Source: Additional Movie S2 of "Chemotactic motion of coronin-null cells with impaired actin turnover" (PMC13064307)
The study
The authors film Dictyostelium discoideum cells lacking coronin A, an actin-regulating protein, in gradients of the chemoattractant cAMP, and examine cell shape, actin distribution and movement in comparison with wild-type cells.

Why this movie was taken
It is one of three movies of stimulated coronin A-null cells (strain HG1569; starved and pulsed with cAMP for 5 to 6 h). Cells lie on glass in buffer; a micropipette filled with 0.1 mM cAMP releases attractant from its tip. Four panels, left to right: bright-field; GFP-actin (green, total actin including the cytoplasmic pool); mRFP-LimEΔ (red, labelled "LimE", marker for filamentous actin); merge of green and red. A white dot marks the pipette tip in the fluorescence panels. Confocal; the related figure shows average projections of six z-planes from bottom to top of the cells, probably also used here. Printed clock 0 to 120.36 s, 35 frames, so about 3.5 s apart on average. Scale bar 10 µm.

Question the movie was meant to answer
How do the shape, position and orientation of a coronin-null cell, and the distribution of its two actin labels, behave over time in a cAMP gradient?

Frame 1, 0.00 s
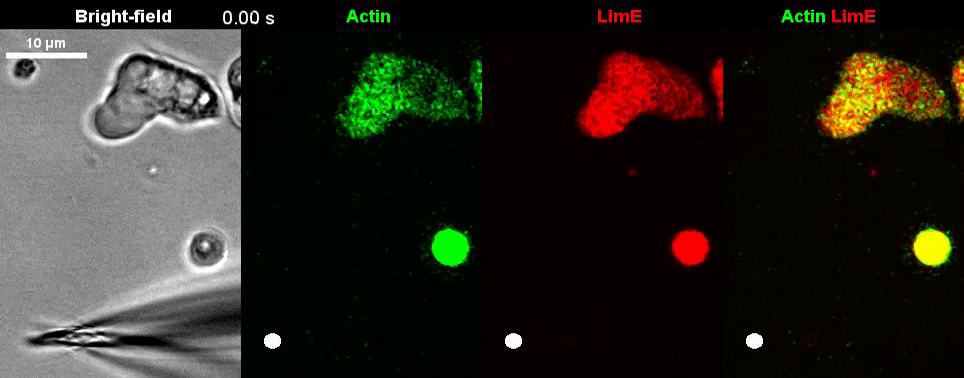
A starved Dictyostelium amoeba reads cAMP through G-protein-coupled receptors spread over its surface. In wild-type cells, stronger receptor occupancy on one side activates Ras and related signals there, so Arp2/3 builds a branched actin front while myosin II contracts the rear. A mammalian coronin helps cofilin and AIP1 dismantle filaments (PMC4443854), but a direct actin role for Dictyostelium coronin A is disputed, and cAMP pulsing, as used here, is reported to restore chemotaxis in cells without it (PMC7073074). The question is therefore less whether this cell can find the source than what kind of front it builds on the way to the pipette, whose tip lies roughly 27 µm away.

At the start the cell is already polarised in shape: bent and about 15 µm long, with a smooth, organelle-poor lobe extending on the side nearer the tip and organelles and granules packed into the other half. That layout suggests a broad leading lobe, though one frame cannot show that it is advancing or that cAMP induced it. GFP-actin and LimEΔ are both stronger in the lobe, but LimEΔ fills it diffusely, with no sharp crescent at its edge. Unbound probe, projection through cell thickness and exclusion by organelles could contribute, so this is not yet proof of local polymerisation. In the granular half, two rounded regions are poor in GFP-actin without a matching loss of LimEΔ; vacuoles should exclude both probes, so they are possibly nuclei. The small, round, saturated body nearer the pipette is probably a rounded or dying cell; a second cell touches the field's edge.

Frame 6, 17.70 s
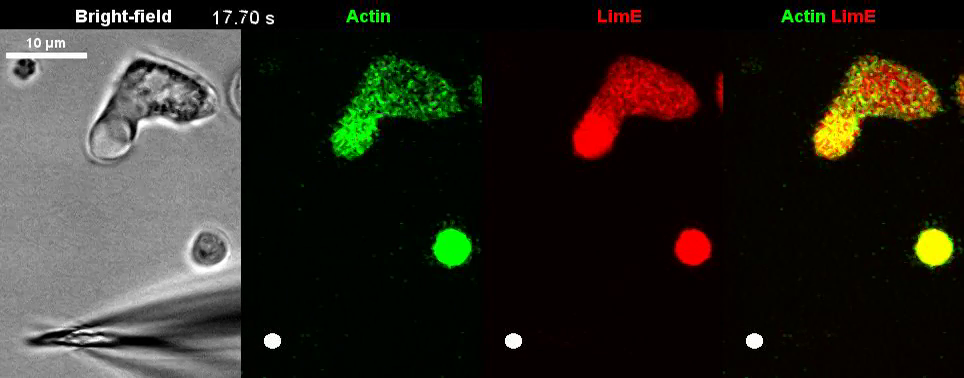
The coronin-null cell extends its front toward the cAMP source, but the body has not yet followed. The smooth lobe gains almost 3 µm in 18 s, bringing its edge to about 24 µm from the tip, while the granular rear stays nearly in place. This supports the earlier reading of a leading lobe, although a single cell without a pre-stimulus view cannot prove that cAMP set its direction.

The advance is stepped: the edge moves by over 1 µm in the first 3.5 s, more slowly after that, and stops in the last 3.5 s. The lobe narrows as it lengthens; when it stops, it rounds up into a knob behind which the cell narrows to a neck. Cytoplasm may be squeezed into the knob by cortical contraction, and pressure-driven growth and actin-driven protrusion both remain possible.

GFP-actin and LimEΔ brighten in the lobe together, mostly in that last interval as the knob rounds up, and they fill it rather than forming a rim. Because the rise comes with rounding and not with advance, a thicker, organelle-free knob is a sufficient explanation; filaments accumulating because they are dismantled slowly without coronin would look similar.

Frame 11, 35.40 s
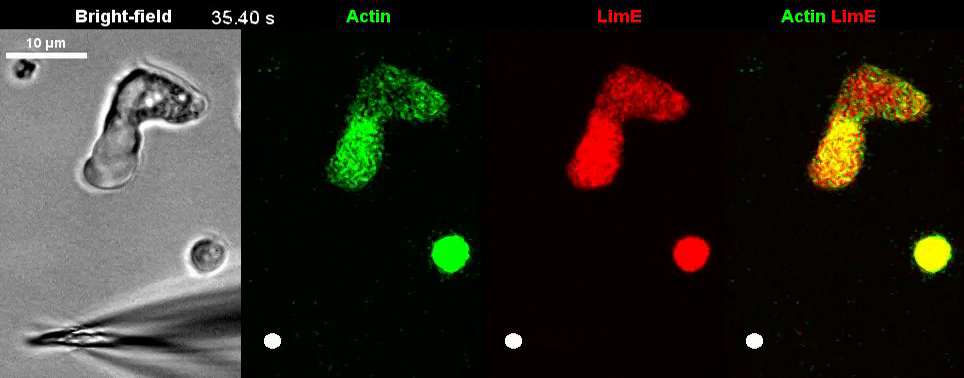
The coronin-null cell now moves material as well as reaching. Its front gains about 3.5 µm, ending roughly 20–21 µm from the tip, while the rear tip draws in by over 1 µm and the granular half slims. The cell's footprint stays near 110–115 µm², so cytoplasm is being redistributed forward, perhaps with help from myosin II contraction at the rear. The constriction behind the knob relaxes, so the neck was transient, and the same front persists without a rival.

The advance is uneven: the largest step, nearly 2 µm deep, comes at about 28–32 s and leaves a smooth, rounded cap. A sharp arc crosses the lobe just where its edge lay one frame earlier. In Dictyostelium, blebs leave their old cortex behind as such a scar while a new cortex forms under the displaced membrane (PMC5532237), so this step was probably a bleb, although bright-field alone cannot show that the arc is actin.

GFP-actin and LimEΔ remain concentrated through the whole lobe. In the newly gained margin LimEΔ is only about 10–15% below the neighbouring lobe, but GFP-actin is about 25–35% below it. A thinner edge alone should dim both alike, so the new margin has probably not yet filled with actin filaments, or LimEΔ enters or binds there sooner.

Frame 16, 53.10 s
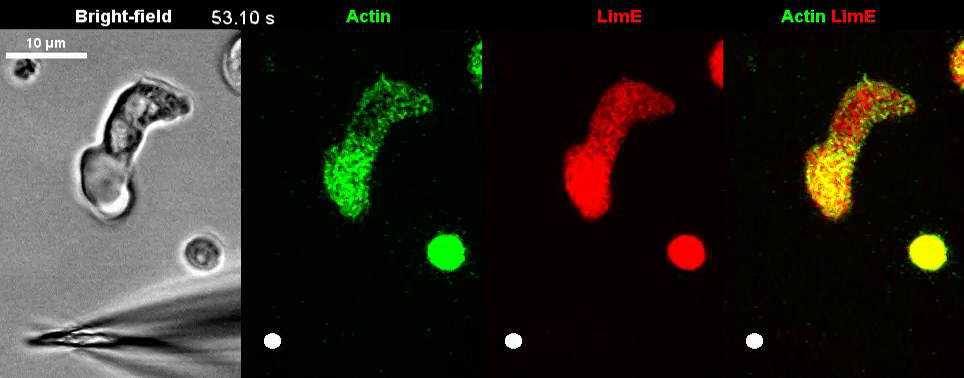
The coronin-null cell keeps its front but steers it unevenly, while its rear joins the advance. The lobe pushes sideways until about 42 s, then stops extending that way. By 46 s two smooth bulges have appeared within one frame interval: one extends the lobe toward the pipette, the other swells from the concave flank between the earlier side push and the neck and becomes a shoulder. In chemotaxing Dictyostelium under agarose, blebs favour concave flanks (PMC5532237), so the shoulder probably arose as a bleb. The front gains about 3 µm, ending roughly 17–18 µm from the tip. At 53 s a small smooth cap appears on the opposite flank, slightly off the direct line to the pipette; it too could be a bleb, although actin-driven growth could contribute.

The rear tip retracts by about 2 µm, the bend opens, and organelles move into the neck, strengthening the case for forward transfer of contents, probably helped by rear contraction. A thin spike left at the outer bend is probably a retraction fibre.

GFP-actin and LimEΔ still fill the swollen lobe. The two GFP-actin-poor regions seen at the start now lie one behind the other, the leading one inside a rounded body entering the neck. GFP-actin there is less than half the cell's median while LimEΔ stays close to it, which fits nuclei better than vacuoles. GFP-actin remains along the rear margin, perhaps as cortex.

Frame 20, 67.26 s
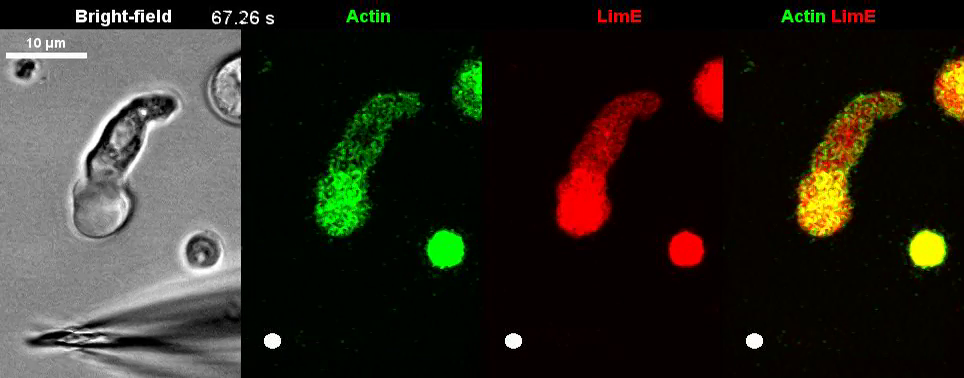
The coronin-null cell corrects its course by building on the existing front, then rounds that front up again. The cap that was slightly off line is overtaken between 56.6 and 60.2 s, when the lobe bulges by about 2 µm toward the pipette side. A second push follows by 63.7 s, and then the edge stops while the lobe reshapes into a smooth knob in front of a renewed neck. The front ends about 14–15 µm from the tip, a gain of roughly 3 µm.

Organelles stay out of the knob, the rear retracts by more than 1 µm and thins, and the body straightens, so contraction probably keeps pushing cytoplasm forward. Such fast, smooth bulges are consistent with blebs, but actin polymerisation could produce them too.

GFP-actin and LimEΔ fill the whole lobe without a lasting rim. Each new bulge is at first about 20% poorer in GFP-actin relative to LimEΔ than the adjoining lobe, and this deficit largely disappears within 3.5–7 s. That sequence fits a bleb first filled by cytoplasm and then by an actin network; newly grown filaments that LimEΔ marks early, before total actin builds up, are an alternative.

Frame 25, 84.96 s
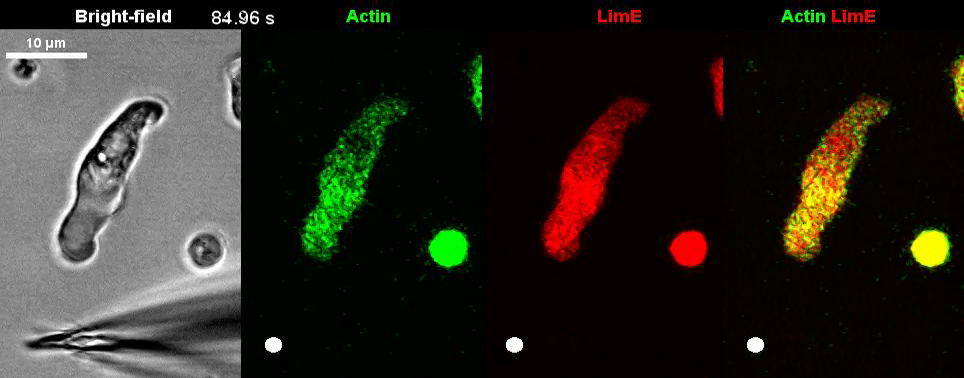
The coronin-null cell unfolds its swollen lobe into a narrower front and keeps the same axis toward the pipette. The front gains about 3.5 µm, ending roughly 11–12 µm from the tip. A smooth cap grows from the pipette-facing side of the knob by about 74 s and lengthens over the next two frames, while the old opposite flank stays behind as a shoulder. A small rounded bulge follows at the leading end by 85 s. The neck widens and vacuoles advance behind the lobe, but the rear retracts only about 1.5 µm, so the cell stretches.

GFP-actin and LimEΔ no longer peak throughout the lobe: both are brightest in the former knob, now near mid-cell, and dimmer in the new front. Filaments there may be cleared slowly without coronin while the front moves on, but the new front may simply be thinner. Successive blebs remain possible, although this gradual lengthening over several frames also fits actin-driven growth.

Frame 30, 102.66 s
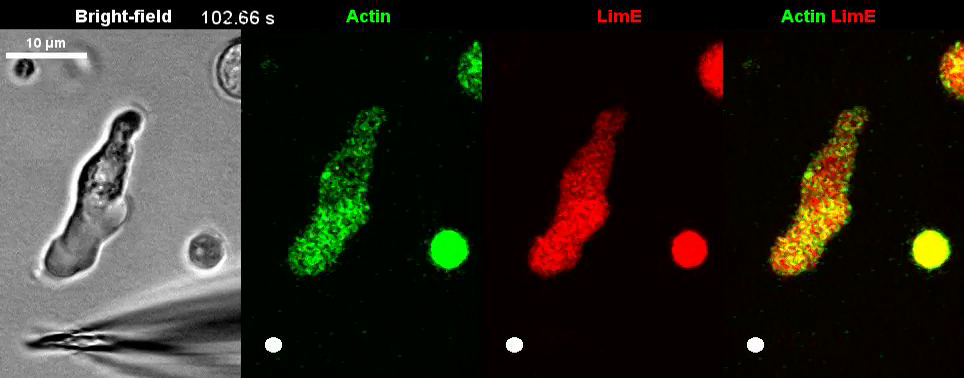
The coronin-null cell holds its course, gaining about 2.5–3 µm to end roughly 8–9 µm from the tip, while the front repeats its cycle of swelling and extending. By 88.5 s the leading end rounds into a smooth knob. By 92 s a clear, organelle-free bulge about 2 µm deep has inflated from the concave flank behind that knob, and over the same 3.5 s the leading edge draws back by almost 1 µm. A bulge at one place with retreat at another fits internal pressure being relieved through a weak spot in the cortex, so a bleb is the likeliest reading, though rapid actin growth is possible. The leading edge recovers within the next frame and moves on while the bulge stays put, so it does not become a competing front. The edge is briefly angular near 99 s, then lengthens smoothly again.

The rear draws in by about 3 µm and loses its hook, so the body now follows the front more closely, probably through rear contraction.

GFP-actin and LimEΔ again fill the front and the bulge, without a sharp rim. The dim front at 85 s was therefore temporary; it brightened within one frame interval, just as it rounded into a knob, which favours thickening or inflow over slow build-up of filaments. The organelle-rich mid-body stays poorer in GFP-actin relative to LimEΔ.

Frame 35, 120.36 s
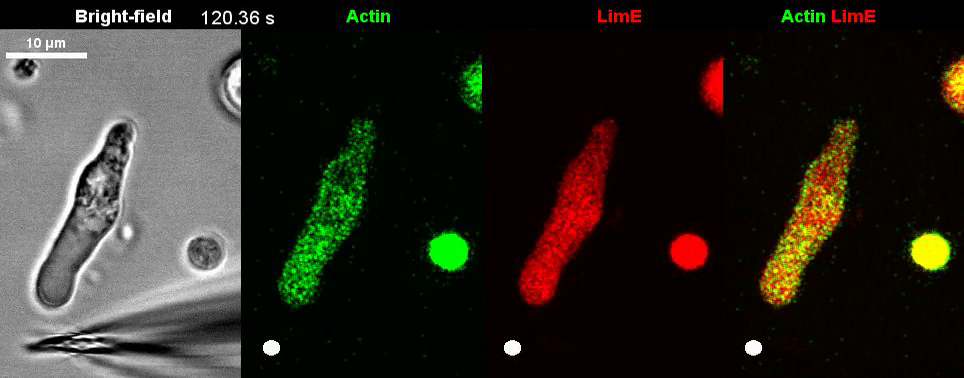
The coronin-null cell straightens into a single smooth column aimed at the pipette, and its competing shape features disappear. The front first tilts slightly off line, rounds up by about 110 s, then lengthens steadily by about 0.5–1 µm per frame, ending roughly 5 µm from the tip. The flank bulge is absorbed into the cell side, as expected if an actin cortex re-forms under it and the front takes up the cytoplasm. Faint arcs near the end at 113–117 s could be old cortex behind small caps, but the even pace also fits actin polymerisation.

The rear draws in by nearly 2 µm, less than the front gains, leaving the cell about 25 µm long.

GFP-actin and LimEΔ spread more evenly along the cell. LimEΔ is slightly brighter at the rounded end, hinting at a filament-rich cap, though thickness could contribute. The main GFP-actin-poor patch has travelled with the cell. Its LimEΔ stays near the cell's median while GFP-actin is about a third of its own, so it is more likely a nucleus than packed vacuoles, which should exclude both probes.

Over 120 s, the front covers about 22 µm, so this cell advances persistently toward the source without coronin A. That agrees with reports that coronin A-null cells chemotax once they have been pulsed with cAMP (PMC7073074).

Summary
A starved Dictyostelium amoeba senses cAMP through receptors over its surface, builds or inflates a front toward the source and contracts its rear. This coronin A-null cell is already polarised at 0 s, with an organelle-free lobe on the pipette side. The same front persists for 120 s and covers about 22 µm (roughly 11 µm/min), from about 27 to 5 µm from the tip. It advances by repeated swelling and lengthening: knobs form near 17, 67, 88 and 110 s, and smooth bulges appear within one frame interval (32, 46, 53, 60 and 92 s). Several look like blebs: the old edge remains as an arc inside the lobe at 32 s, and the bulges at 46 and 92 s inflate from concave flanks, the latter while the leading edge draws back almost 1 µm. The steady lengthening after 110 s also fits actin polymerisation. Off-line pushes are overtaken from the existing front and do not become rivals. The rear starts to follow by 35 s, probably by contraction, and organelles move forward behind the clear front. The rear tip comes only about 9 µm closer, so the cell straightens and stretches from about 15 to 25 µm with little change in footprint (about 110–120 µm²).

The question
The movie answers this partly. For this cell, shape, position and orientation are clear: the bent cell (0, 35 s) straightens by 67–85 s, becomes a column aimed at the pipette by 120 s and approaches throughout apart from a brief pause at 92 s, without reaching the tip. GFP-actin and LimEΔ mostly favour the front lobe (0, 35, 67 s), peak behind the new front at 85 s, and are more even at 120 s; no lasting sharp crescent appears. Newly gained margins are at first about 20% poorer in GFP-actin relative to LimEΔ and mostly recover over about 7 s. How much of the lobe's brightness is filament is unresolved, because thickness, free probe and projection also affect it. The front already faced the source, and this movie has no pre-stimulus view, moved pipette or wild-type cell, so gradient-induced polarity and coronin-specific defects are not tested in it. The companion movies point the way: wild-type cells push ragged, spiky fronts with LimEΔ concentrated at the rim, and other coronin-null cells swing the same rounded, clear fronts toward a moved pipette.

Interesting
1. The front alternates between a rounded knob and an extension, and new bulges gain LimEΔ before their full share of GFP-actin. Blebs that fill with cytoplasm and then rebuild a cortex would do this; so would new filaments marked early by LimEΔ. I am confident of the lag but not of the mechanism, and if the two labels were imaged one after the other this could exaggerate it. In the authors' companion movie, clear zones persist under a blebbistatin derivative, so they may not depend on myosin II. Faster simultaneous imaging of membrane and cortex markers, with myosin II or Arp2/3 inhibition, would separate the options.

2. Both labels stay brightest in the former knob at 85 s while a dimmer front extends beyond it, and the front brightens within 3.5 s when it rounds up. Thickness or inflow explains this more simply than slow filament disassembly without coronin. Confidence is moderate. A volume marker for ratio imaging, plus GFP-actin FRAP in null, rescued and wild-type cells, would test it.

3. Two rounded mid-body regions have much less GFP-actin but near-normal LimEΔ from the first seconds; one remains distinct and travels with the cell to 120 s. Packed vacuoles should exclude both probes. In the wild-type companion movie, similar rounded bodies exclude GFP-coronin but contain mRFP-LimEΔ, as nuclei would. Two nuclei would fit the known cytokinesis defect of these mutants (PMC7073074), but the second region fades after about 70 s. A nuclear marker and single confocal planes would settle it.

